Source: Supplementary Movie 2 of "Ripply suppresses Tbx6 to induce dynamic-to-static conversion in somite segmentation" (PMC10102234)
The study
The authors use zebrafish mutants, transgenic and knock-in lines, staining, live imaging and mathematical modelling to ask how the segmentation clock, an oscillation of her1/her7 expression in the presomitic mesoderm (PSM), relates to the formation of somite boundaries, and what the Ripply and Tbx6 proteins do in this.

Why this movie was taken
It is the mutant counterpart of a wild-type movie made with the same reporter. The living embryo lacks both ripply1 and ripply2 (double homozygous mutant) and carries one knock-in copy of her7 tagged with three copies of Achilles, a fast-maturing YFP variant. The single greyscale channel shows this fluorescence; brighter means more tagged endogenous Her7 protein. The dechorionated embryo is embedded in low-melting-point agarose and filmed by light-sheet microscopy at 23.5 °C, 1 frame per min, 207 frames. Single panel; no clock, scale bar or orientation label is visible in the first and last frames.

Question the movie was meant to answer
How does the Her7 signal change over time and along the body axis in an embryo without ripply1 and ripply2?

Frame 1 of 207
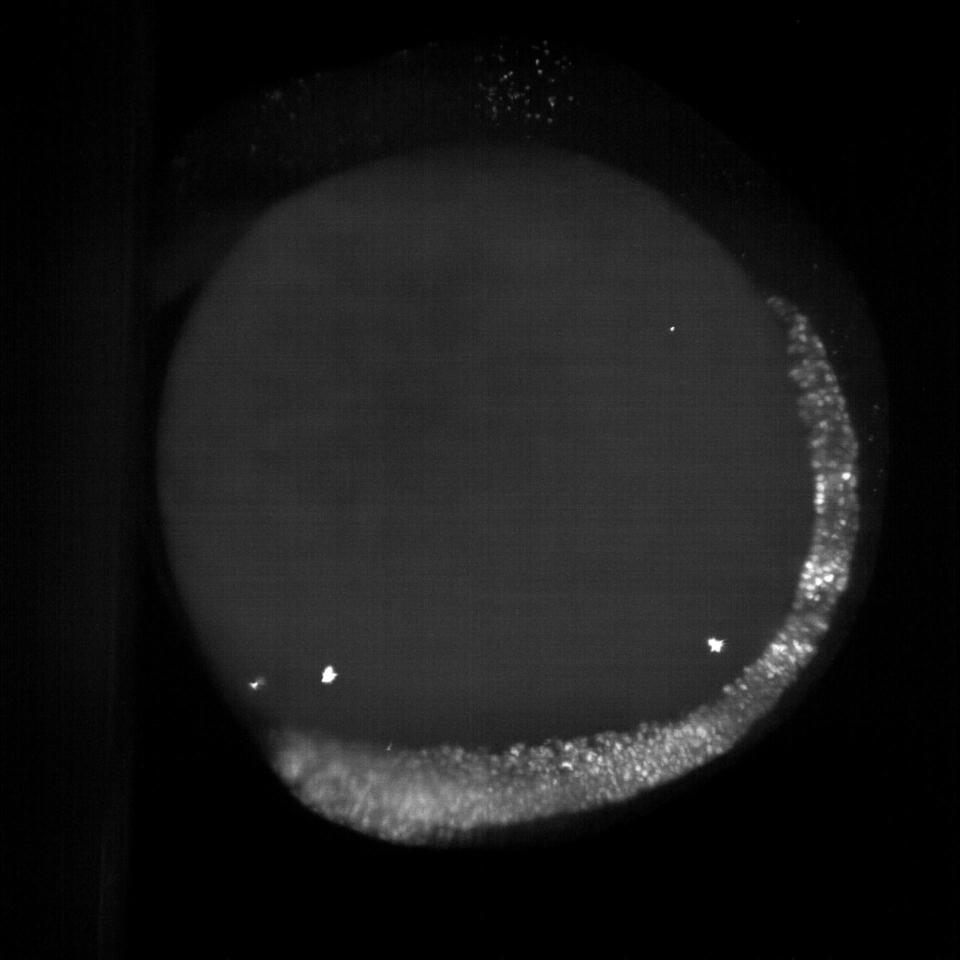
The tissue lighting up is the paraxial mesoderm, wrapped around the yolk from the broad tailbud toward the narrower trunk end nearer the head. Its cells run the segmentation clock: Her1 and Her7 proteins repress their own genes after a delay, and because both mRNA and protein are short-lived, levels rise and fall. Delta-Notch signalling keeps neighbours in step. In wild type, oscillations slow toward the anterior PSM, so kinematic waves appear to sweep forward through cells that merely switch on in sequence. There, Ripply1 and Ripply2 normally cause Tbx6 protein to be removed, which sets the future boundary; since Tbx6 supports her1/her7 expression, this should also help end cycling. This embryo lacks both Ripplys, so the movie tests whether waves still form, travel and stop.

At this moment Her7 is high across the tailbud and posterior PSM, while further anterior it is divided into bands of bright cells separated by dimmer ones, evidence of differing clock phases along the axis. Weaker Her7 signal continues well anterior, to the tapered end of the tissue, probably because persistent Tbx6 keeps the gene active there. No regular somite blocks are evident, although this reporter does not mark boundaries directly. One frame cannot show whether the anterior cells are still oscillating or hold steady Her7.

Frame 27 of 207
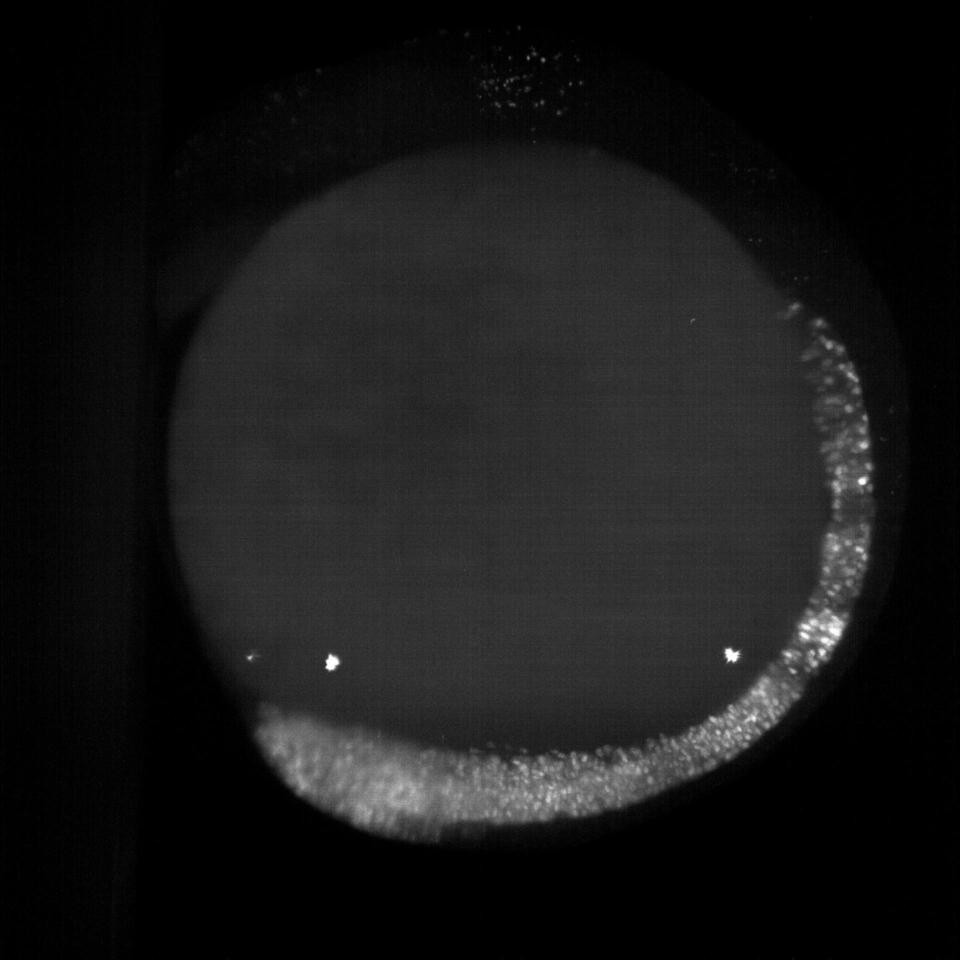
The clock is still running and still making waves without either Ripply. The broad zone of Her7-positive cells in the mid-PSM shifts steadily toward the trunk as cells ahead of it switch on and those behind dim. The next band anterior to it moves less, and it narrows and brightens until its cells are the brightest in the PSM. A shorter, slower advance is what lengthening periods toward the anterior would produce, so neither Ripply is needed to launch or slow these waves.

The band that was brightest at the start has meanwhile faded and spread, probably because Her1/Her7 repression and rapid protein turnover outpace new synthesis, though it has not gone dark. Further anterior, Her7 persists in many cells, some bright ones barely changing, with a dim gap now clearer between two groups. That fits continued Tbx6-supported expression, but 26 minutes is too short to distinguish stalled cells from very slow oscillators.

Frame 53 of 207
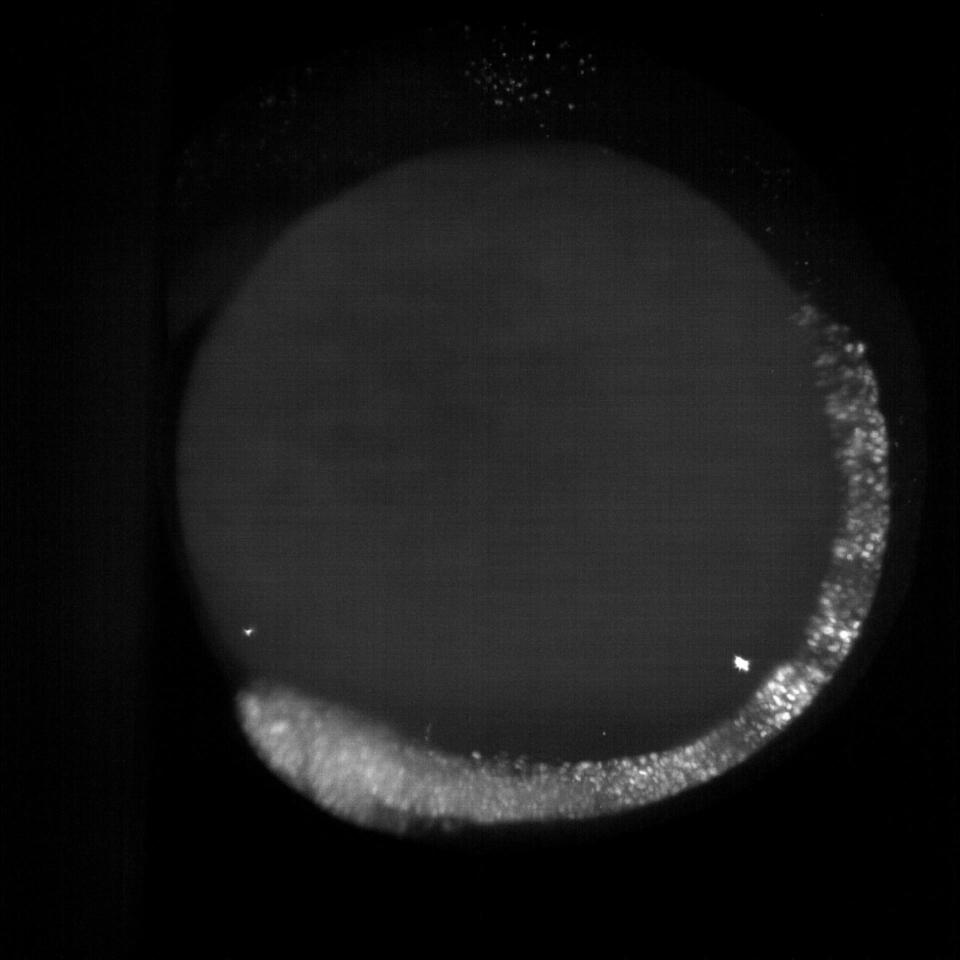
The clock delivers another wave, and the anterior PSM again slows and concentrates it. The band that was second in line advances only a short way while its cells brighten and its width shrinks, and it takes over as the brightest about 10 minutes into the interval. It peaks posterior to its predecessor, as expected if the slowing zone retreats tailward while the axis elongates. Behind it, the broad posterior zone moves farther forward, leaving dimmer cells between it and the tailbud, whose own Her7 dips and then rises again.

The former brightest band fades later in the interval, yet many of its cells keep substantial Her7. Farther anterior, Her7 is not frozen. The dim gap noted earlier fills, the group nearest the trunk front nearly doubles its signal, and the cells between those two dim. The band that was brightest at the start of the movie thins to a narrow row and creeps trunkward, although the tissue itself drifts slightly the other way. Neighbouring groups therefore peak in turn, as in a slow wave, and cell movement does not explain it. Persistent Tbx6 would explain why these cells can still make Her7.

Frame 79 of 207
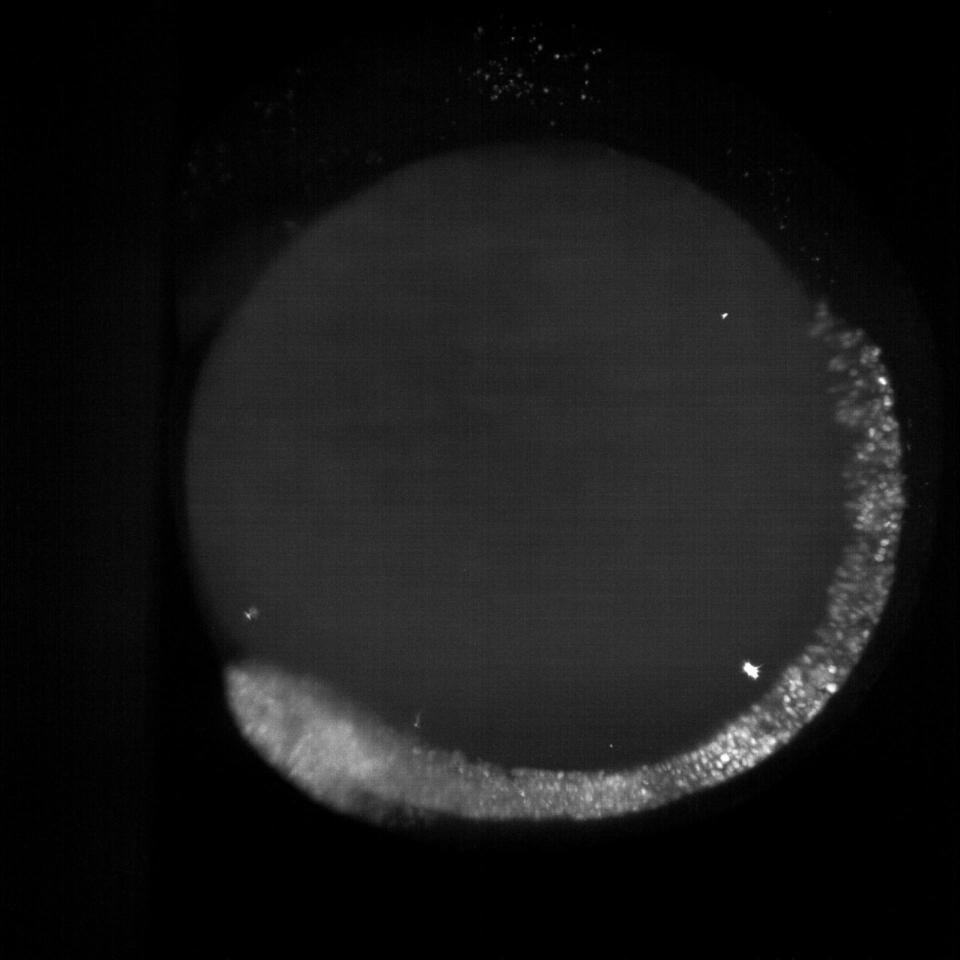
The clock passes another wave forward, and the anterior PSM again compresses it. The mid-PSM band travels toward the trunk while its cells brighten, and about 19 minutes into the interval it overtakes its predecessor as the strongest Her7 domain, again peaking farther tailward. Behind it, a following band separates from the tailbud as the cells between them dim. The tailbud swings through a shallow trough of its own, its Her7 easing down for most of the interval, most clearly on its trunk side, without going dark. So the posterior oscillator still seems coordinated and feeds successive waves without Ripplys.

The previous peak band barely moves. It stays bright for about half the interval, then becomes a mixture of bright and dim cells rather than shutting off uniformly. The band ahead of it loses more than half its signal, yet many cells keep some Her7. Farther anterior, a cluster gains signal on the trunk side of the narrow row seen earlier, while the group nearest the front, which had just risen, falls again. Bright crests are thus still moving slowly trunkward through tissue that hardly moves, which supports slow cycling over a simple freeze. Persistent Tbx6 probably sustains it, though single cells are not followed here.

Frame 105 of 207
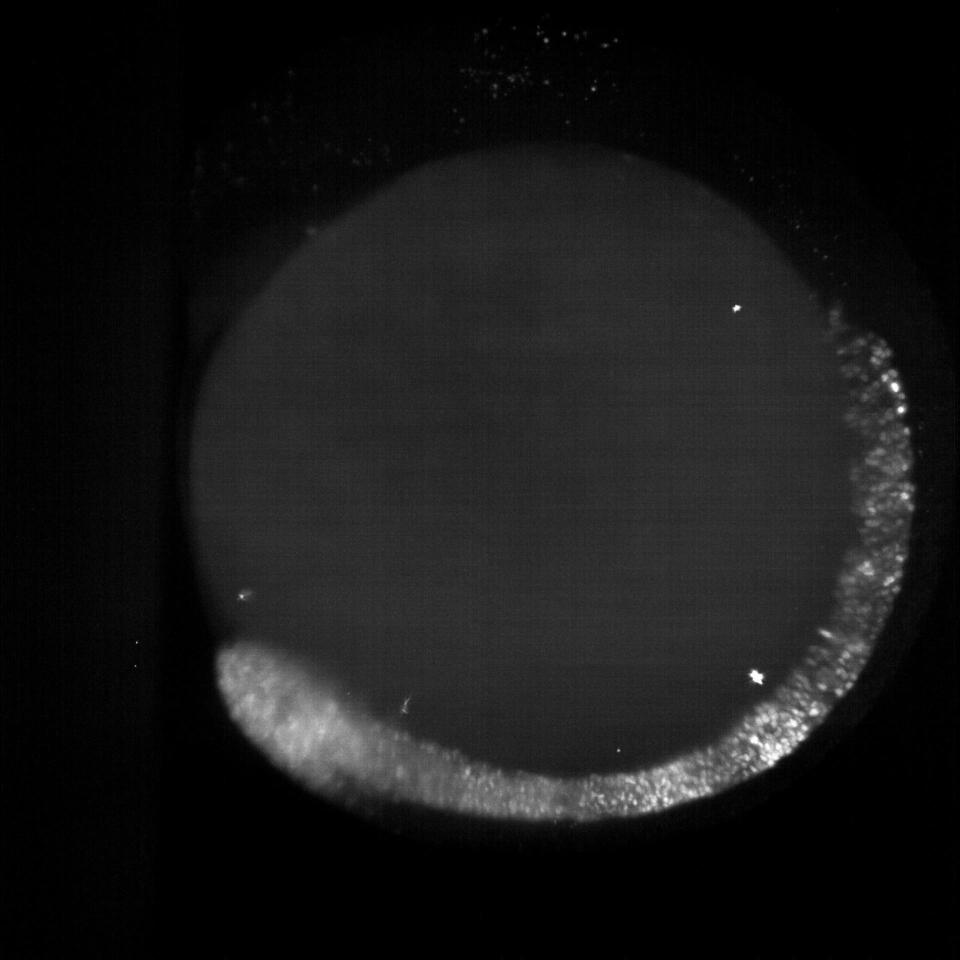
The clock keeps sending waves forward, and the anterior PSM keeps slowing them. The next band advances toward the trunk as cells ahead of it switch on and cells behind it dim, leaving a Her7-low gap between it and the broad zone extending from the tailbud. Its predecessor moves much less, continues to brighten until mid-interval, and remains the strongest Her7 domain, so no handover has occurred yet.

The more anterior former peak loses signal in many cells, becoming patchier. Ahead of it, the tissue that carried the brightest band at the start of the movie reaches a second, lower Her7 peak about 15 minutes into the interval. It had fallen to roughly a fifth of its starting level around frame 55, so this patch has gone high, low and high again in a little over 90 minutes, about twice the tailbud's cycle. Farther anterior, the cells nearest the front roughly double their signal while those just behind them sink to a trough. The anterior tissue is therefore still making new Her7 and cycling slowly, rather than retaining old protein. Persistent Tbx6 would explain why synthesis can resume. Bright and dim cells lie side by side within these groups, so synchrony is imperfect, and single-cell cycles are not resolved.

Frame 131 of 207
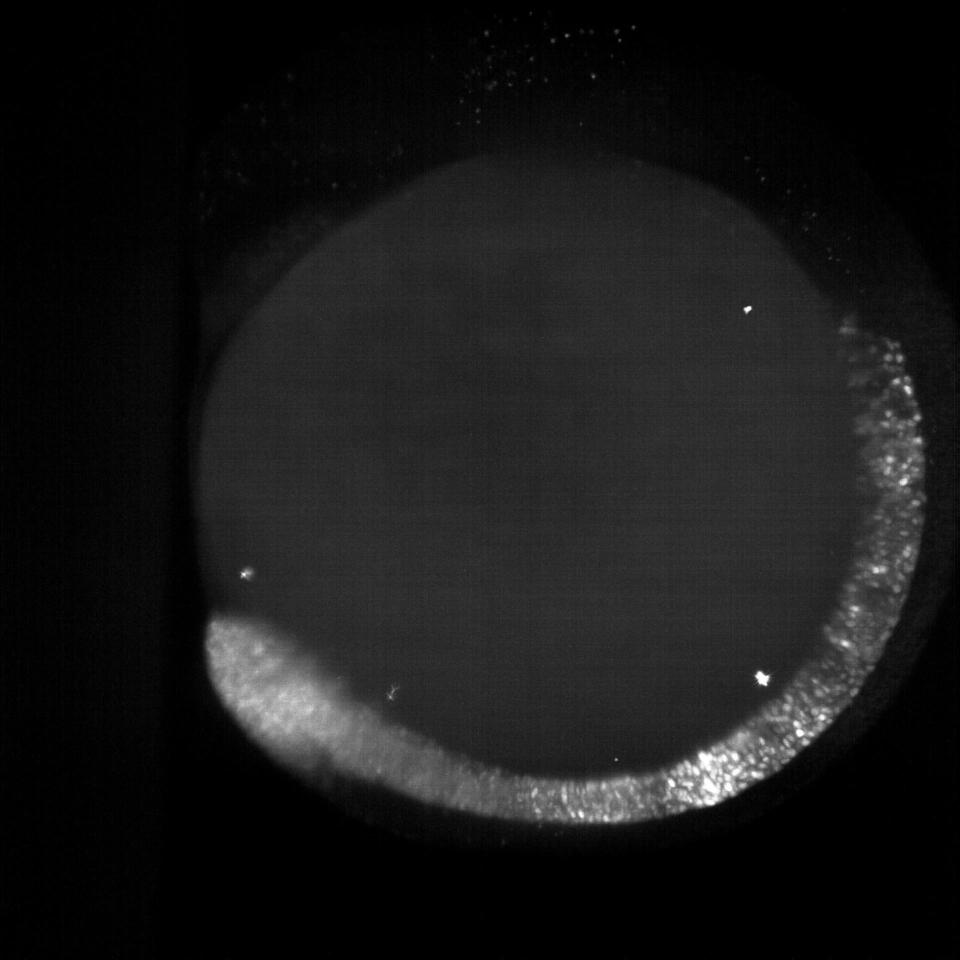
The next handover comes early in this interval. The advancing band overtakes its predecessor as the strongest Her7 domain within the first 3 to 6 minutes, about 37 minutes after the previous takeover, then slows almost to a stop as its cells go on brightening, peaking tailward of the last one. The front of the broad posterior zone moves up behind it as a new band, leaving a narrow Her7-low gap ahead, while cells between this band and the elongating tailbud dim. The tailbud dips and brightens once more. The posterior clock is therefore still cycling coherently.

The displaced band fades without clearing, into intermingled bright and dim cells. The cluster that rose earlier now loses signal in many cells, while tissue just on its trunk side gains it, so that rise was the crest of a slow wave that is still moving forward. Farther anterior, signal concentrates in a compact group that nearly doubles in brightness, in cells that had been bright around frame 50 and dim near frame 95. That is a second peak roughly 90 minutes after the first, about as high. A few intense cells nearby hardly shift, so bulk tissue movement explains little of this. Persistent Tbx6 probably keeps her7 inducible there.

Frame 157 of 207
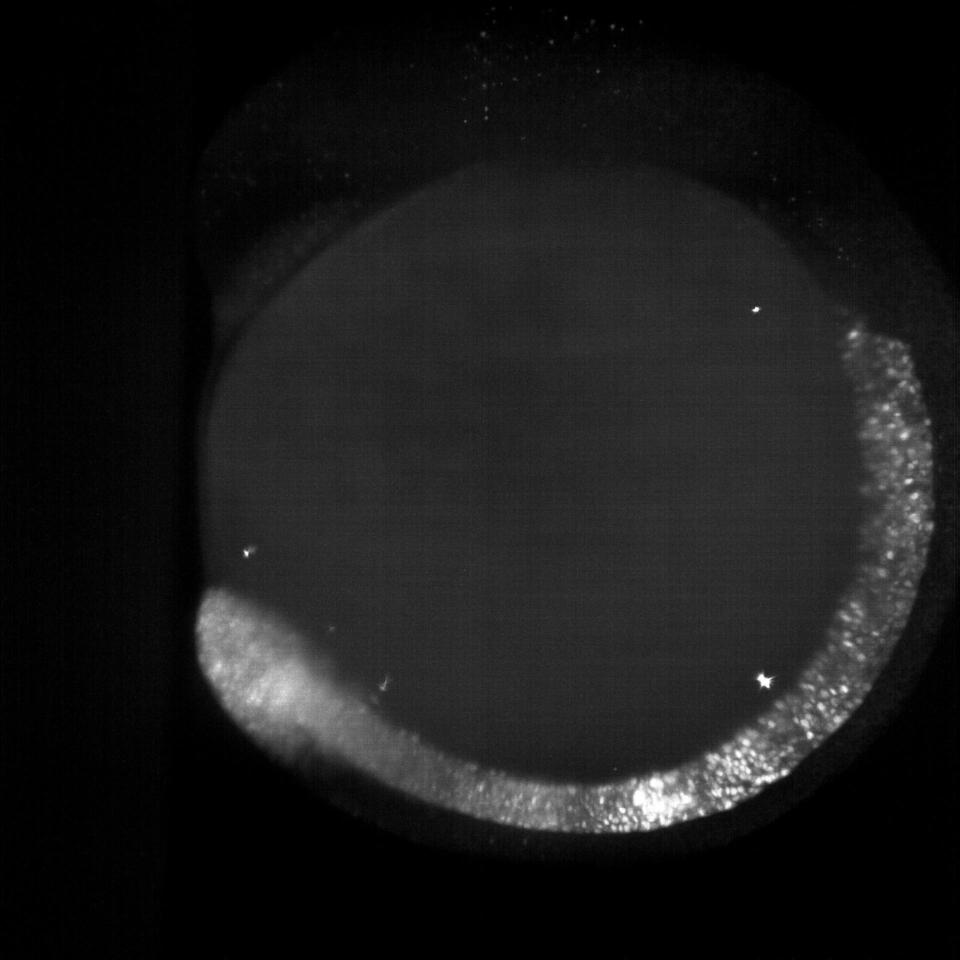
The clock completes another handover. The band that was next in line creeps trunkward while its cells brighten and concentrate, and it overtakes its predecessor about 14 to 17 minutes into the interval, again roughly 37 minutes after the previous takeover. It peaks tailward of the last, so the slowing zone is still retreating. A weaker Her7 domain now forms behind it across a dim gap, and Her7 remains strong in the extending tailbud, so the posterior oscillator is still supplying waves.

The displaced band loses intensity but breaks into bright and dim neighbours instead of clearing. Ahead of it, most of the intense cells left from the earlier rise and fall dim further, while tissue that carried one of the earlier peak bands brightens again. The compact group near the front loosens into scattered bright cells, and the cells on its tailward side, dim at the start of the interval, roughly double their Her7 as the slow crest reaches them. Her7 is therefore lost in one place and regained in the next, in sequence along the axis, without the anterior tissue shutting off. Persistent Tbx6 probably supports this synthesis. Patches of tissue complete slow cycles, although single cells are not followed.

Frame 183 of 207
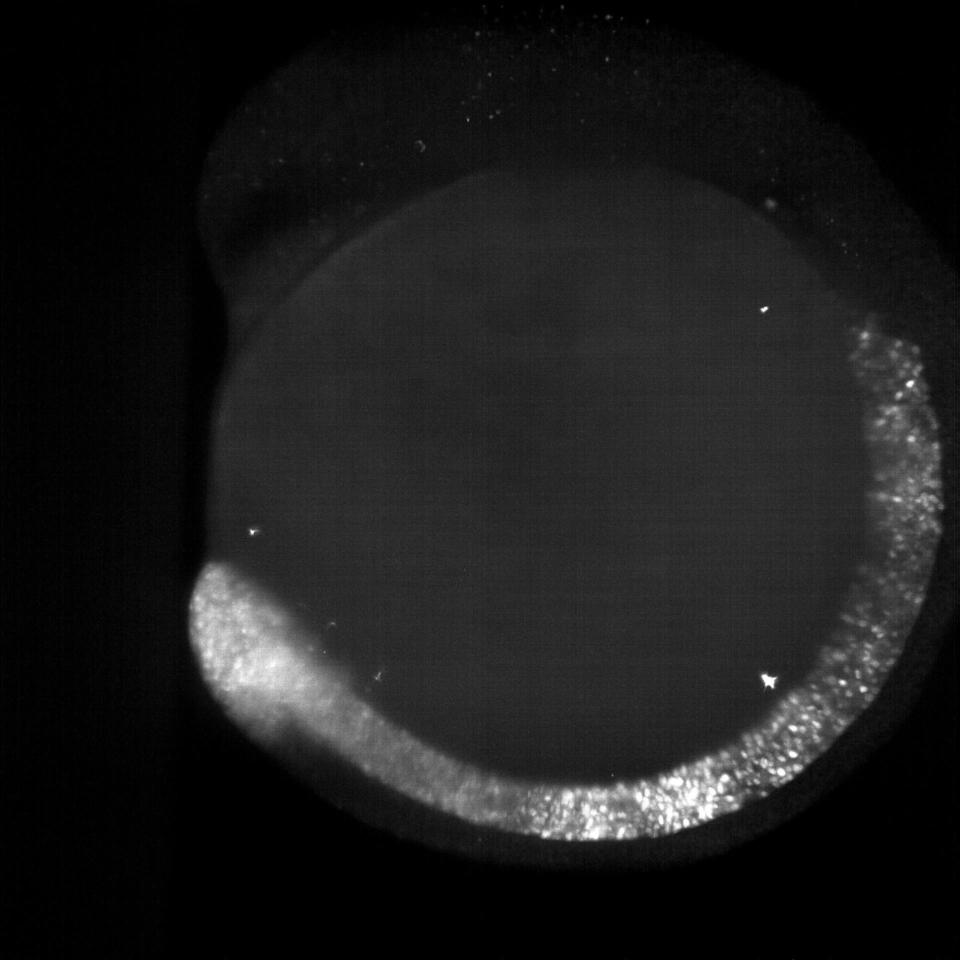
The clock is bringing the next wave to a peak. The weaker domain that was forming behind the brightest band becomes a strong band as its cells gain Her7 and its rear edge moves trunkward, faster than the band ahead. By the end the two are close to equal, separated by a narrow, partly filled gap, so the next handover is almost due, 35 to 38 minutes after the last. Behind them, the front of the broad posterior zone advances across a short Her7-low gap, and Her7 rises throughout the tailbud. Near-simultaneous gain there suggests neighbours remain in phase, although sharper focus on the tip may exaggerate it.

The older peak spreads and loses its solid core, while the band ahead of it becomes patchier. Farther anterior, the scattered cells partly resolve into a narrow row of Her7-positive cells across the tissue, with dimmer cells on either side. The row is the crest of the slow wave that had been moving up behind the front: cells on its tailward side pass their peak and dim while cells on its trunk side gain Her7. Because the tissue hardly moves, sequential synthesis and loss explain it better than cell rearrangement, with her7 probably still supported by Tbx6.

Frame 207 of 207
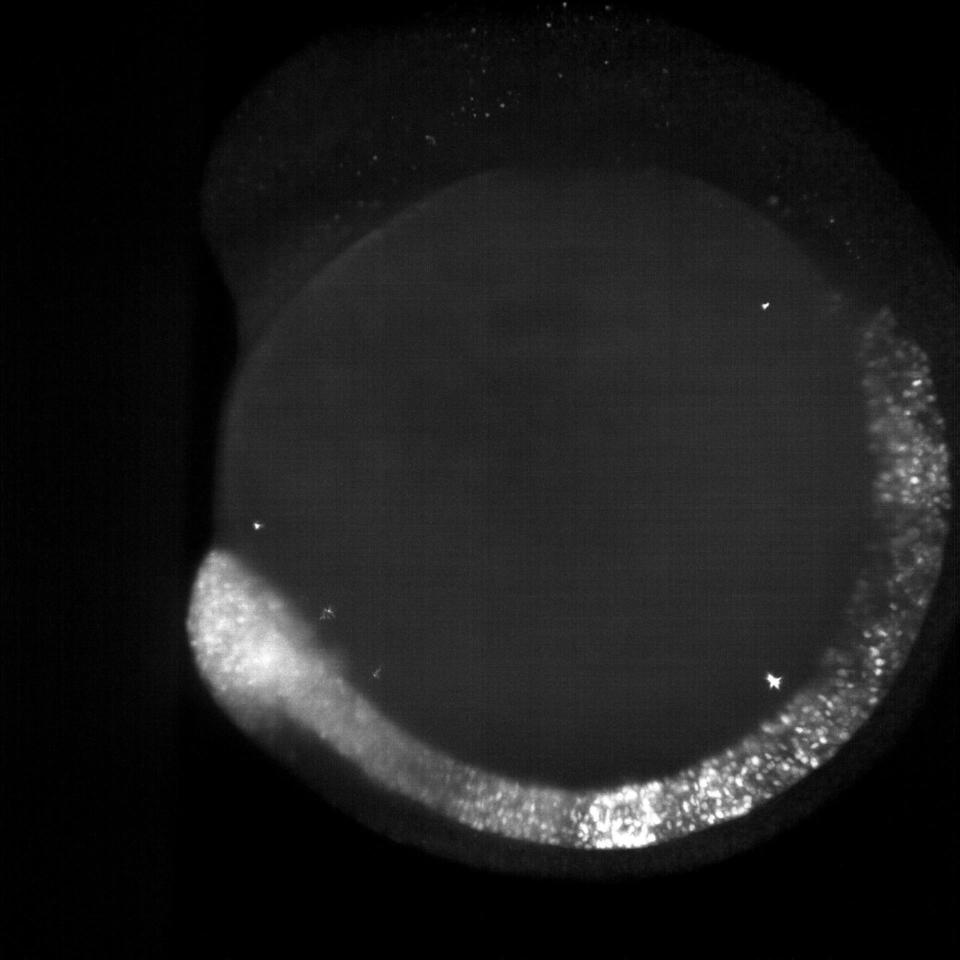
The clock completes the handover and sets up another wave. The rear band's cells keep gaining Her7 and overtake the one ahead about 4 to 5 minutes in, roughly 40 minutes after the last takeover. The band then advances little and forms a compact block. Behind it, across a narrow Her7-low gap, the front of the broad zone has become the next weaker band, while the tailbud stays strongly positive.

The displaced band frays into bright and dim neighbours again. Farther anterior, the narrow row broadens trunkward into a group as cells on its tailward side dim, so the slow crest is still moving toward the front. Her7 synthesis continues there, probably sustained by persistent Tbx6.

Across the movie, waves arise, travel and slow without Ripplys, then continue as weaker, slower waves through tissue that never shuts off cleanly. Patches of anterior tissue complete whole cycles of roughly 80 to 90 minutes, about twice the tailbud's 40, though single cells are not followed. In the companion wild-type movie, Her7 falls to background after a patch's last peak and does not return. Ripplys therefore seem needed to end the oscillation rather than to generate its waves or set their pace.

